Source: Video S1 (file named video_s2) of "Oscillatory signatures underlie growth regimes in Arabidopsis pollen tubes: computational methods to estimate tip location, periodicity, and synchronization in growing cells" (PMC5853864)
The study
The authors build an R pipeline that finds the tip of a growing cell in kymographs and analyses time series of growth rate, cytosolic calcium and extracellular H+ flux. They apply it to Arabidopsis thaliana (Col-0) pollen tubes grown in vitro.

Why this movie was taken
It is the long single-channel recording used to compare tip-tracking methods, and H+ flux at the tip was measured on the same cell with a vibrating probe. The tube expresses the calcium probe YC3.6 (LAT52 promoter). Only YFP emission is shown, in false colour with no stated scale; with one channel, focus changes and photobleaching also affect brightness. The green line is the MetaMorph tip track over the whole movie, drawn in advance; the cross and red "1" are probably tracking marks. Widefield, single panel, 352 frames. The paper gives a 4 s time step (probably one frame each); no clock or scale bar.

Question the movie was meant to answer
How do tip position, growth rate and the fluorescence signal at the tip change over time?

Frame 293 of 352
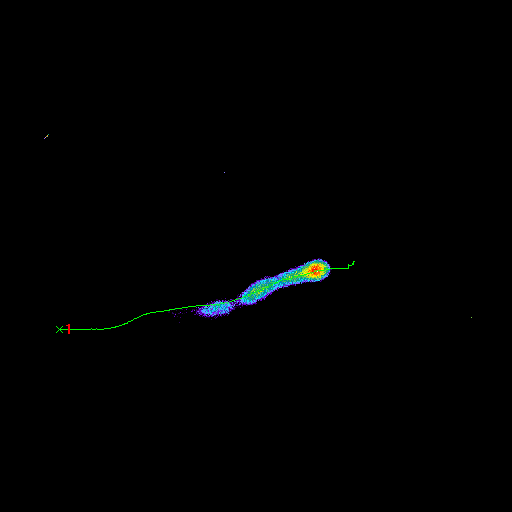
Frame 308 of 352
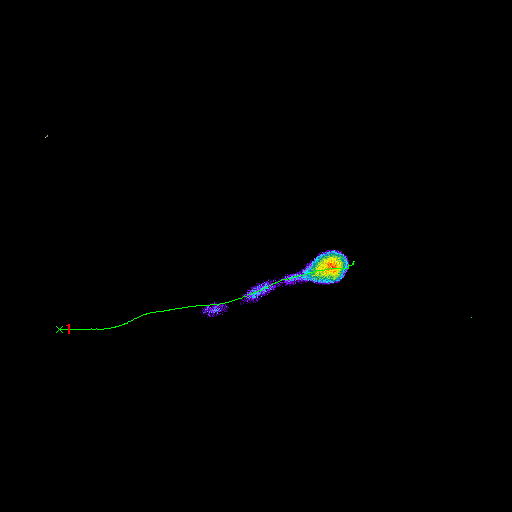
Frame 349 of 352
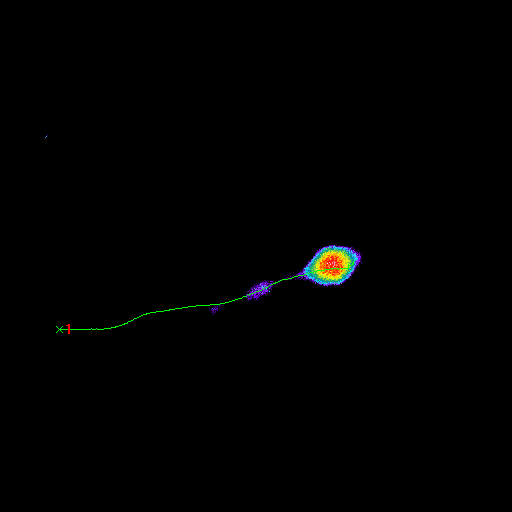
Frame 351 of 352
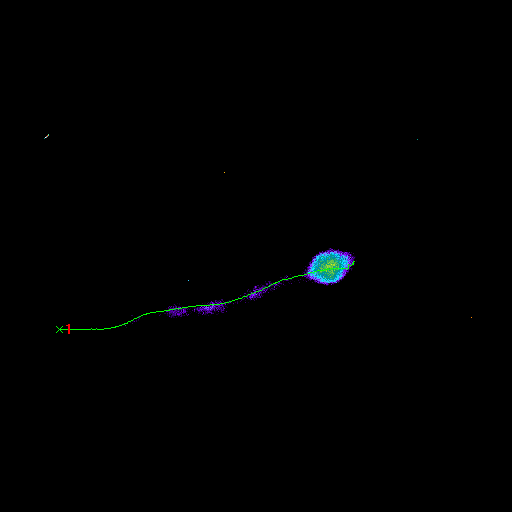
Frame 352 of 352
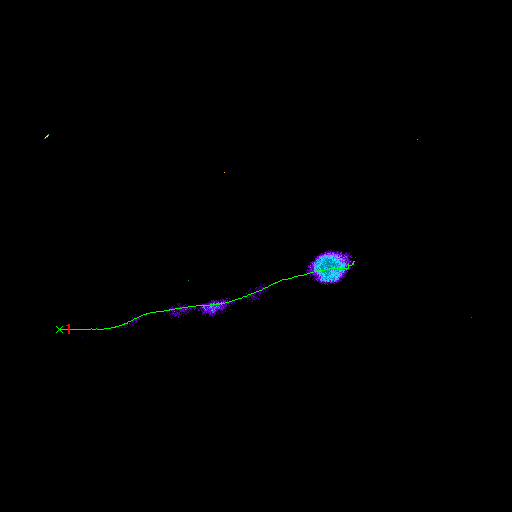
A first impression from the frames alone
The apex retracts before its YFP collapses. After minutes of near-stalled growth the bulb keeps its brightness pattern while its front, nose included, draws back within about one frame step. The bulb then dims sharply over the next two steps and ends small, pale and almost without a nose. Because the outline moves before the signal falls, this is not just a fainter edge. Candidates are cytoplasm detaching from the wall and being drawn back, elastic recoil of an over-stretched wall as turgor drops, or a small leak at the soft nose. A classic burst would throw out a plume, and none is visible, so a quiet collapse of a growing tip is unusual. Which process acts is inference; YFP alone cannot show calcium, volume or turgor separately.

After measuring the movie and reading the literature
Swollen pollen tip shrinks as its glow falls
In the last three frames of one recording, the swollen tip of one stalled pollen tube appears to pull in by about a micrometre and loses fluorescence, but the claim that the outline moves before the signal falls is not supported, because the display range changes in the same frame.

Everything below rests on one event in one tube (1 of 1), three frames long. The decisive tests, unscaled raw frames and an independent focus, wall or membrane marker, could not be run.

The tube grows for about 20 minutes, stalls and swells into a balloon. The first reader saw the bulb draw back before its YFP fell and read the order as meaningful.

An inward step is there in the pixels. With contours at fixed fractions of each frame's own peak, the front steps back 3 to 5 pixels between frames 349 and 350; in the preceding frames no step went back by more than 0.75, 1.0 and 2.25 pixels at the 25, 50 and 70 % levels. The flanks come in by 1-2 pixels, and the near shank stays in place. One result counts against a biological cause: the front also jumps 3-4 pixels per frame, forwards, at frames 235-238, around a sudden drop in the paper's kymograph of the kind the authors attribute to refocusing.

The order is not supported. It rested on the bulb keeping its colours in frame 350. Specks fixed in the image, away from the tube, jump in brightness in that same frame, the brightest from 52 to 95 display units, 14 standard deviations. So the display mapping changed, and equal colour no longer means equal signal. A pure gain change would give a 40 % loss in frame 350, but a black-level shift fits the specks as well, so the amount is open. The raw-scale kymograph in Fig. S3 points the same way: over its last three or so columns the bulb goes from red to yellow to light blue. Contraction and loss most likely start within one 4 s step.

The cause is inference. Failure of the ballooned tip is favoured: relative outlines shrink rather than blur, and bulb and near shank dim while the far shank does not. Against it, the neck brightens in frame 350 and the far shank in 352, and no plume is seen, in a search without a positive control. A focus change or disturbance at the end of the run is nearly as likely. Elastic recoil or plasmolysis ahead of signal loss lacks its key evidence.

The other movie shows a slow retraction without collapse. The paper names the balloon shape and plots the end of the run in Fig. 8A and the drop in Fig. S3, without comment that I found. Rapid rupture at pollen tube tips is well known, for example in maize tubes within seconds of an added peptide. Nothing new is established here.

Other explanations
1. Focus change or sample disturbance at the end of the run (operator, vibrating probe, chamber), about 38 %. For: the authors report refocusing events in this kymograph; drops at 7.7 and 15.7 min go with speck brightening at frames 116-117 and 236-240 and, at the second, with 3-4 px front steps; which shank stretch is bright changes in 351-352, including rises in neck and far shank. Against: blur should widen a relative contour; near shank does not shift in 350.
2. Cytoplasm drawn back from an intact wall (plasmolysis-like, or the paper's 'cytosol retracting'), about 8 %. For: neck, then far shank, brighten. Against: coincides with the display reset, at existing blob positions; no far-shank brightening visible in the raw kymograph; known retraction in the other movie is slow.
3. Elastic recoil with turgor loss before any leak, about 3 %: needs the outline-first order, which is not supported.
4. Lamp or exposure drop alone, about 1 %: would not invert the near/far shank ratio.

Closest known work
Nearest opened: PMC2879413 (passages): maize tubes in vitro burst at the very tip within seconds of ZmES4, contents released explosively. Same: rapid failure at the tip. Different: induced, maize, visible discharge. Source PMC5853864 (opened): same cell; balloon described, final drop plotted in Fig. S3 without comment. Abstract openings only: PMC4526917 (ES peptide causes swelling before burst), PMC3833986 (oscillating growth until the tube finally bursts), PMC4844282 (plasmolysis review). Left as new: nothing established; at most one uncommented end-of-run event without a visible plume.

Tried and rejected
First crop missed the tube. A simple palette path misassigned colours; rebuilt and given approximate segment weights, so values are ordinal to roughly linear. Fixed-absolute-level outlines with pure-gain correction shrink more but depend on an unknown black level; relative contours used instead. A rule that specks brighten whenever the tube dims was checked and is only partly true: at 281-285 the tube dims while the specks do not rise further (the brightest already saturated), and over about frames 50-113 the specks fall while the tube stays flat or declines. What drives the display range is therefore unknown; only that it changed in 350 is used. Backward pulse of cytoplasm (neck, then far shank): not claimed, see rivals. Plume search: empty, no positive control. Rise of background in the last kymograph columns: not separable from edge blending.

